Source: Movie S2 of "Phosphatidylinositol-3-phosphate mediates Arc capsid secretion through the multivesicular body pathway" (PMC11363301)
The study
Arc resembles a viral Gag protein and can carry RNA between cells in virus-like capsids. The authors fuse Arc to HaloTag (HaloArc), express it in cultured mammalian cells, and use live imaging, biochemistry and genetics to ask where in the cell it goes and how it is released.

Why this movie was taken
It is the tag-only control for the HaloArc movies. A live HEK293T cell expresses HaloTag alone, without Arc, labelled with 200 nM JF549 HaloTag ligand, a fluorescent dye that binds the tag. Imaging is by HILO (highly inclined and laminated optical sheet) microscopy, used here for single-molecule imaging inside cells. Single panel, one channel, shown in an intensity colour map: warmer colours mean higher intensity, not a second marker. 500 frames; the printed clock is in whole seconds, starting at 0 s and apparently reading 4 s at the end, so roughly 10 ms per frame (inferred, not stated). A white scale bar is shown, but its length is not given for this movie.

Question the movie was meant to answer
How is the HaloTag signal distributed inside the cell when no Arc is attached, and how, if at all, does it move over time?

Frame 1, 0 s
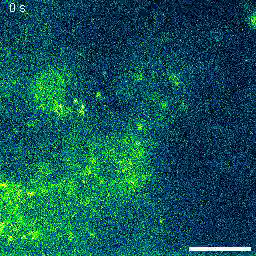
This HEK293T cell is making HaloTag alone, a roughly 33 kDa enzyme derived from a bacterial dehalogenase that bonds covalently to the JF549 ligand, so the signal mainly reports labelled tag plus any unbound dye. HaloTag has no known mammalian targeting sequence or binding partner. In other cells, such proteins wander freely through the cytosol and can usually enter the nucleus. At an assumed 10 µm²/s, a free molecule would travel about 0.6 µm in a 10 ms frame, smearing into haze instead of forming a spot. The control asks whether the tag or dye, without Arc, creates compartments or directed movement that could be mistaken for Arc trafficking.

At the start, most of the tag looks dispersed: grainy, diffuse signal spreads through the cell and drops toward a dim region on one side, probably outside the cell or where it is very thin. The haze is patchy, perhaps because cell thickness varies within the light sheet or organelles exclude the protein; no nucleus can be identified confidently. A few compact spots, including a small cluster beside one brighter patch, suggest slower or concentrated material, such as dye or tag in endosomes or lysosomes, or small aggregates. One frame cannot show whether they persist or move.

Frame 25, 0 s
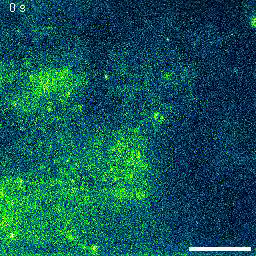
Over about a quarter-second (frame count), most HaloTag behaves as a mobile, unanchored pool. The broad bright regions and the dim gap between them stay roughly in place, while small patches within the cell brighten and fade over tens of milliseconds; the area beyond the cell shows only noise that is unrelated from frame to frame. Molecules exchanging within a volume set by cell thickness or organelles would do this, although photon noise makes most of the finest grain.

A slower minority is already present. Most of the cluster beside the upper brighter patch is gone within tens of milliseconds, probably mobile molecules or small carriers, but one member stays almost motionless for about 0.1 s. Free tag would have travelled about 2 µm in that time at the assumed rate, so a small vesicle, aggregate or brief binding is likelier for that spot. Several dim points in the lower cell also hold their sites throughout, which suggests dye or tag on fixed structures or the coverslip. A point in the dim gap wanders by little more than its own width. None of these slower spots makes a directed run.

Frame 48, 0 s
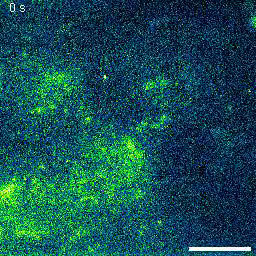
HaloTag still behaves mainly as a mobile, dispersed pool. The two main bright regions and the dim gap hold their places over roughly another quarter-second (frame count), while signal within them keeps changing. Local thickness or excluded volume, rather than binding, probably sets this pattern.

Short-lived spots and short streaks recur along the upper shoulder of the lower bright region, but change shape and position, nearly fading out between appearances. Either one slow carrier is jostling locally, or successive labelled molecules are passing through a thin strip of cytoplasm. At the lower margin of the upper bright region, by contrast, a compact spot arrives late and then stays almost in place for about 70 ms, so some material there is slow.

Immobile tag or dye is clearest in the lower cell, where several dim points keep their sites throughout; one can be followed for about 0.2 s without leaving its own width. The tiny point in the gap still shifts by up to about its own width before settling, so it is a real emitter, probably dye or tag loosely tethered to a surface or structure, not a detector defect.

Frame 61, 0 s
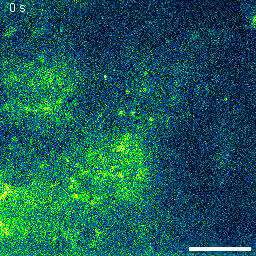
HaloTag remains a mobile, dispersed pool over this interval of little more than a tenth of a second (frame count), with the two main bright regions keeping their places and no net redistribution.

Discrete spots fall into slower and faster groups. At the lower margin of the upper bright region, one spot holds nearly the same position throughout, about 0.13 s, although its outline is briefly lost in a short streak beside it. For this spot, that favours a slow particle or local holding site, perhaps a vesicle or small aggregate, over successive molecules passing through. In the strip between the bright regions, spots instead appear at different positions, singly or in twos and threes, and vanish within a few tens of milliseconds, as expected for molecules or small carriers crossing the light sheet or for blinking dye. A clump to the right of the gap lasts about 40 ms, then disperses into haze.

None makes a directed run. The spots in the strip are too brief to link reliably, but the slow one can be followed and makes no net advance.

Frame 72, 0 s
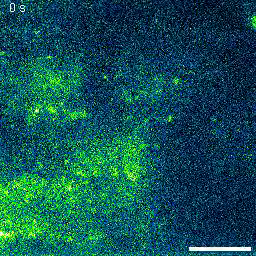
HaloTag stays a mobile, dispersed pool over about a tenth of a second (frame count): its broad bright regions and dim gap hold their places while the grain within them reshuffles.

The slow group gains support. At the lower margin of the upper bright region, a compact spot recurs at nearly the same position, shifting only slightly, in most of the frames, whereas freely diffusing tag should have blurred away. A slow vesicle or small aggregate is likely, although a local holding site remains possible. The row of spots and short streak beside it now appears too abruptly to trace as movement along a track. By contrast, a bright spot right of the gap holds its place for a few tens of milliseconds and then vanishes, through either release, leaving the light sheet or blinking.

A rounder body cut off by the upper-right edge stays put throughout. It could be dye-loaded endosomal material, debris or part of another cell, so tag- or dye-related puncta can occur without Arc. None makes a directed run.

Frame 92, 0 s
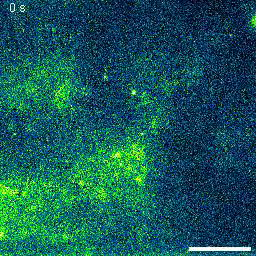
Most HaloTag remains a mobile, dispersed pool: over about 0.2 s (frame count), the broad regions keep their places while signal within them flickers, so there is no net redistribution.

The slower population changes its sites. Along the lower margin of the upper bright region, the row and streak fade within tens of milliseconds, but the compact spot among them stays for roughly another 0.1 s before it is lost. It has then lasted about 0.4 s in almost one place, far longer than free tag could, which supports a small vesicle, aggregate or bound molecule; release, exit from the light sheet or bleaching could each end it. A compact spot at the right side of the gap appears in the second half of the interval, is indistinct once, then recurs almost in place until the end. That probably reflects one slow particle flickering in and out of detection, or repeated visits to a local site.

A brighter spot farther right appears while that one is indistinct, but the two cannot be linked confidently as one moving carrier. Directed transport of the tag alone still lacks support.

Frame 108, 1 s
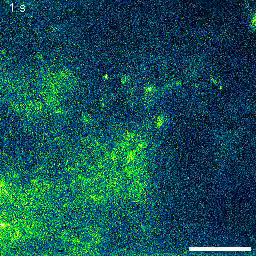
HaloTag still behaves mainly as a mobile, dispersed pool over about 0.15 s: the broad regions keep their places while their grain reshuffles. The clock turns to 1 s near frame 100, which supports the 10 ms estimate.

The slow particle or holding site at the right of the gap lasts a little longer, with a compact spot almost in place for about 70 ms before it is lost. The later spot farther right cannot be linked to it.

Just above the upper corner of the lower bright region, one spot appears, then a close pair, a streak and finally a single spot, all within one small area over about 0.1 s. That is longer than the few tens of milliseconds I gave for spots in this strip, so some tag or dye is probably slowed there, perhaps on jostling vesicles or by confinement in thin cytoplasm; repeated visits by different molecules remain possible. Their shifts go back and forth without net advance, giving no support for motor transport.

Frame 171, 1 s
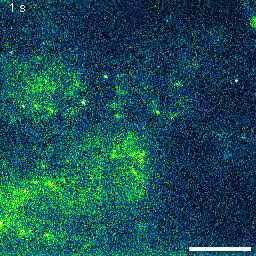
HaloTag remains a mobile, dispersed pool over about 0.6 s (frame count): the broad bright regions and the lower region's sharp margin keep their places with no clear overall dimming. Ongoing exchange within a fixed cell volume would explain this.

In the strip between the bright regions, spots keep appearing at new positions. At the corner where I proposed slowing, a spot stays nearby for about 0.1 s, then fades or gives way to others farther along the gap. Holding there is probably brief. I would not link these as one advancing carrier, because shape and brightness change and free tag could cross that distance between views.

Longer holding appears elsewhere. At the lower margin of the upper bright region, a compact spot stays within about twice its own width for the last 0.3 s, drifting slightly, as a slow vesicle, aggregate or bound molecule would.

A sharp point lights up abruptly midway in the dimmest area, probably at or beyond the cell edge, and stays fixed for about 0.3 s. Dye or tag landing on the coverslip is most likely. It shows immobilisation without Arc, not trafficking.

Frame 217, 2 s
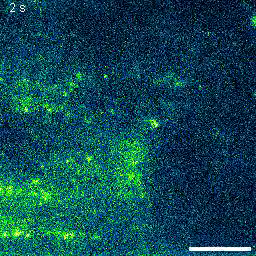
HaloTag remains a mobile, dispersed pool over about half a second (frame count): the main bright regions keep their places, with no sustained net redistribution.

Holding now gains its strongest support. At the lower margin of the upper bright region, one compact spot stays within little more than its own width throughout, for almost half a second, while others beside it come and go. A small vesicle, an aggregate or tag bound to a fixed structure would fit; freely diffusing tag would not. At the upper-right corner of the lower bright region holding is shorter: a compact spot sits in place for about 70 ms, then is lost, and signal just beyond it recurs without net advance.

The newer point in the dimmest area loses most of its brightness within a few tens of milliseconds; faint signal lingers close by for about 0.3 s, so one emitter probably bleached or left and another remained. The older point in the gap stays fixed. Spots also line up along the lower cell region, where averaging over this interval leaves a faint continuous strip. That suggests a standing feature, perhaps a cell edge or strip of cytoplasm, but no movement along a filament is seen.

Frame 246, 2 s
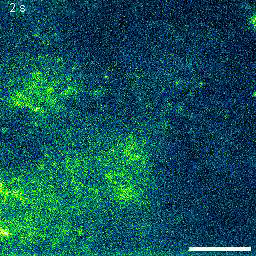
HaloTag remains a mobile, dispersed pool over about a quarter-second (frame count); its broad regions and the lower region's margin keep their places. Individual spots in the lower row break up within tens of milliseconds, yet the strip they occupy stays brighter than its flanks on average, so it is a standing feature rather than a chance alignment.

One spot now makes a short, traceable run. Just beyond the lower region's corner it moves outward along the thin strip in consecutive frames, covering about a third of the scale-bar length in 70 ms. Even if that bar were only 2 µm, this is about 9 µm/s, above the 2.8 and 5.1 µm/s averages reported for motor-driven cargo in one axon track (PMC11785820). Diffusion that happens to run straight, perhaps guided by thin cytoplasm, is likelier than motor transport.

Elsewhere material is held. The spot at the lower margin of the upper bright region persists and a second joins it; another at that region's gap-facing corner holds for about 0.1 s. Far along the gap, a faint spot jostles around one site throughout, so it is probably a slow particle. The old gap point stays fixed.

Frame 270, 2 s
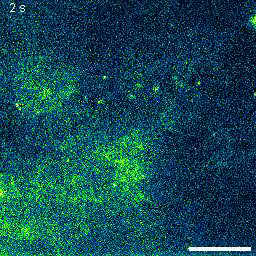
Most HaloTag remains a mobile, dispersed pool over about a quarter-second (frame count). The broad regions keep their places while signal brightens and fades within them, including at the lower region's corner, so this is exchange and photon noise rather than net redistribution.

Brief holding appears at the gap-facing margin of the upper bright region. Signal arrives as a streak, resolves into a brighter spot or two, then lingers faintly almost in place, for about 0.1 s in all. A slow carrier or confinement in thin cytoplasm is likelier than free tag, though successive molecules visiting the same site remain possible. A longer-held spot sits at the outer end of that region's lower margin: one of the two earlier spots has gone, but this one stays at a single site for the whole interval, as bound tag or dye would.

Far along the gap, the faint jostling spot is indistinct in mid-interval and then visible again close to the same place, with no net outward advance, so I would not call this transport. The old gap point stays fixed. The late scatter of spots across the gap probably reflects independent molecules or small carriers.

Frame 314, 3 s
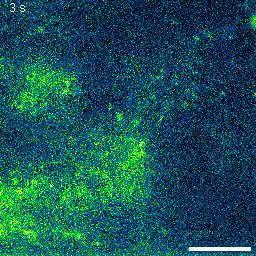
HaloTag remains a mobile, dispersed pool over a little under half a second (frame count). Its broad regions keep their places, with no sustained redistribution.

Immobile emitters now go dark. The old point in the gap stays fixed and bright, then disappears between consecutive frames just before the clock turns to 3 s and does not return. A stationary point in the lower cell is lost in a similar single step about 0.2 s earlier. Abrupt, complete loss fits one or a few dye molecules, stuck to a surface or bound in the cell, that bleached, entered a long dark state or detached.

Along the lower margin of the upper bright region, spots and short clumps come and go, but the spot at its outer end stays at the same site throughout, so at least one particle there is anchored.

Elongated signal again marks part of the lower cell region, where the strip stays brighter than its flanks. Thin cytoplasm squeezed between organelles, or a cell edge, could produce it. Far along the gap, the jostling spot is lost at about the time the old point vanishes. No directed run stands out.

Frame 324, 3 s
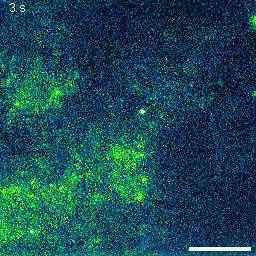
HaloTag remains a mobile, dispersed pool over about a tenth of a second (frame count), with its broad regions in place and only local signal changing.

Holding is now seen at several places together. Near the gap-facing margin of the upper bright region, a compact spot stays nearly in place for about 70 ms. In the lower cell region, a somewhat broader spot recurs at one position throughout, as do fainter points near it, so some material there is effectively immobile. The elongated signal beside it loses its individual spots within a few tens of milliseconds, but the strip itself stays slightly brighter than its flanks.

In the gap, two neighbouring spots shift only slightly over successive views; then a single, much brighter spot appears between their positions, closer to one of them. One slow particle may have moved into better focus while the other left or went dark; merging is possible but unproven. These small shifts fit slow jostling, and directed transport remains unsupported.

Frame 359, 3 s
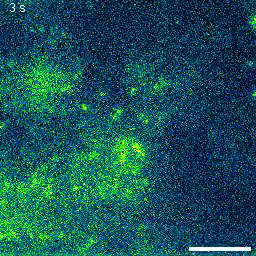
HaloTag remains a mobile, dispersed pool over roughly a third of a second (frame count). The broad regions hold their places, and the corner of the lower bright region looks brighter at the end, but only on the scale of earlier flicker.

The bright spot in the gap is followed within about 60 ms by a less compact one displaced toward the upper bright region, then is lost; a spot near the original position returns about 0.2 s later. This weakens my slow-jostling reading and favours repeated visits, though one particle could have left focus and come back.

Closer to the upper bright region, a spot recurs for about 0.2 s, changing between compact and elongated and shifting back and forth. A slow carrier or confinement in thin cytoplasm would fit. Another site beside it lights up twice, brighter the second time, as with blinking, focus changes or successive arrivals. None of these shifts gives a sustained directed run.

A faint stationary point in the outer gap, fixed since the start, drops almost to background in one step near the end, as expected when a single immobile dye bleaches or goes dark.

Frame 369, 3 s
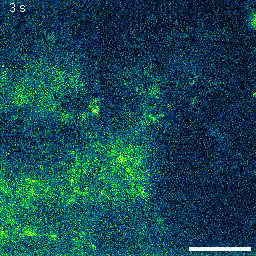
HaloTag remains a mobile, dispersed pool over about a tenth of a second (frame count), with its broad regions in place. The brighter corner of the lower bright region has faded by the next sampled view, confirming that it was flicker rather than tag accumulating.

Beside the upper bright region, the compact spot present at the start is lost at once. A spot then appears a little farther into the gap, gives way to weak scattered signal, and returns brightly at almost the same site. For the last few tens of milliseconds it stays there while spreading from a compact point into a small clump. A slow carrier leaving focus and returning would fit, perhaps joined by other molecules, as would successive arrivals in a confining pocket; the spreading alone cannot establish release.

A sharp point far out in the dim area shows in only one sampled view, as expected for blinking or passing dye. A spot in the lower cell region holds its place for a few tens of milliseconds before it is lost. None makes a directed run.

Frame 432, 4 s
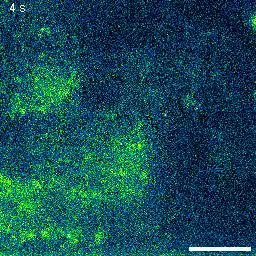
HaloTag remains a mobile, dispersed pool over about 0.6 s (frame count). Its broad regions keep their places, and changing bright patches within the lower one do not last.

The small clump in the gap is followed by a compact spot slightly displaced, then is lost within about 0.2 s, so any slow carrier or confinement there was brief. At the gap-facing margin of the upper bright region, spots appear in short bouts and are absent by the end, which fits repeated slowing in thin cytoplasm. By contrast, the spot at the outer end of that region's lower margin stays at its site for most of the interval, then loses its fixed position shortly before the end, through release, bleaching or replacement by a neighbour.

The row in the lower cell region breaks up and re-forms along the same line, and one spot within it holds almost in place for the last 0.4 s. The row therefore marks a standing strip, perhaps a cell edge or cytoplasm between organelles, with at least one slow particle in it. A stationary point elsewhere in the lower cell is lost early on. None of this shows filament transport.

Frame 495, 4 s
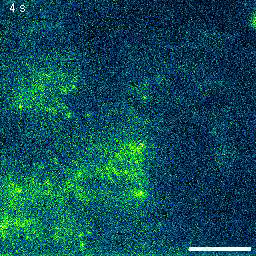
Near the movie's end HaloTag is, as at the start, a mobile, dispersed pool. Over about 0.6 s (frame count) its broad regions keep their places, and the brighter corner of the lower bright region stays within earlier flicker. At that region's lower-right margin, signal flickers over about the last 0.1 s and is brightest as a compact spot in the last view.

Material in the gap appears at shifting sites, displaced back and forth without net advance; one carrier or separate molecules would fit. Signal also returns in bouts at the gap-facing margin of the upper bright region. Along the lower margin of that region a spot jostles by about two of its own widths, and for the last 0.2 s or so one holds at a single site there, probably a slow or bound particle.

In the lower cell the row fades as separate spots, yet its strip stays brighter than its flanks and one spot in it persists for most of the interval. The rounded body at the upper-right edge persists, while a separate bright point at the right edge is lost in one step, as bleaching or detaching dye would be. HaloTag alone again shows holding but no sustained directed run.

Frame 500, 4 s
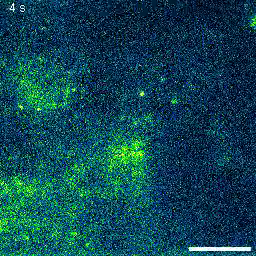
HaloTag remains a mobile, dispersed pool, and these last 50 ms are seen frame by frame, so sampling gaps do not limit this interval. Some material is clearly slow. In mid-gap, weak signal becomes a pair of spots, then one bright spot that sharpens and stays almost in place to the end. At the assumed 10 µm²/s, free tag would spread about 1.4 µm in that time, so a slow carrier or transient binding is likelier. Nearby, another spot holds for about 30 ms, then becomes smeared and faint.

Along the lower margin of the upper bright region, the spot that was already holding stays at its site throughout, now about 0.3 s in all, and a second joins it for the last three frames. One held particle is likelier there than repeated visits.

The compact spot at the lower region's lower-right margin fades within about 30 to 40 ms. No spot advances steadily, so even consecutive frames show no directed transport here.

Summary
HaloTag alone, a small enzyme with no known mammalian address, mostly behaves as a mobile pool in this HEK293T cell. From 0 to 4 s, diffuse signal fills the same broad regions. Patches within them brighten and fade over tens of milliseconds, which the area outside the cell does not do, so molecules probably exchange within a volume set by cell thickness and organelles. Displayed brightness falls gradually across the cell, by roughly 10–15%, probably through bleaching.

A minority of tag or dye is slower. Many spots in the gap hold for 0.03–0.2 s, but others last much longer: one spot at the upper region's lower margin stays nearly in place for about 0.4 s early on, another for about a second between 1 and 2.5 s, and a third for about 1.8 s. Several dim points in the lower cell stay fixed for seconds, some throughout. The gap point settles after about 0.4 s and is lost in one step just before 3 s.

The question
Largely answered for this time scale. Without Arc, HaloTag is mainly diffuse, with many transient spots and a few slow or immobile ones. Followed frame by frame, spots run straight no more often than random steps would. One moved steadily outward for 70 ms near 2.4 s, probably too fast for a motor, so diffusion is likelier.

The answer is incomplete because fast molecules blur within a frame, about 5 s is too short for slow trafficking, and no marker identifies nucleus, membrane or vesicles. Unbound dye cannot be separated from tag. In the paper's HaloArc movie, sampled every 0.5 s, 15 of 17 bright puncta still have signal near their starting sites after about 16 min. That fits a more stable Arc-dependent population, but timing and display differ, so the comparison is only qualitative.

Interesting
1. Slow spots recur along the upper region's lower margin at neighbouring sites for much of the movie. One wandering particle or several bound ones would fit. I am confident material is slow there, but not why. Membrane and endosome markers would test this.

2. The row in the lower cell is a standing strip, brighter than its flanks throughout, with at least one slow particle. A cell edge, cytoplasm between organelles or uneven sheet illumination could cause it; my confidence in any one is low. ER and microtubule markers, and rotating the illumination direction, would separate them.

3. Stationary signal arises without Arc. Several fixed points, in the lower cell and the gap, vanish in single steps, as one or a few dyes would; a right-edge point builds up from about 1.4 s and is lost at about 4.6 s; the rounded edge body persists. Dye-only cells, cell-free coverslips and lysosome staining would separate stuck dye, debris, endocytosed material and bound tag, and guide which HaloArc puncta to trust.

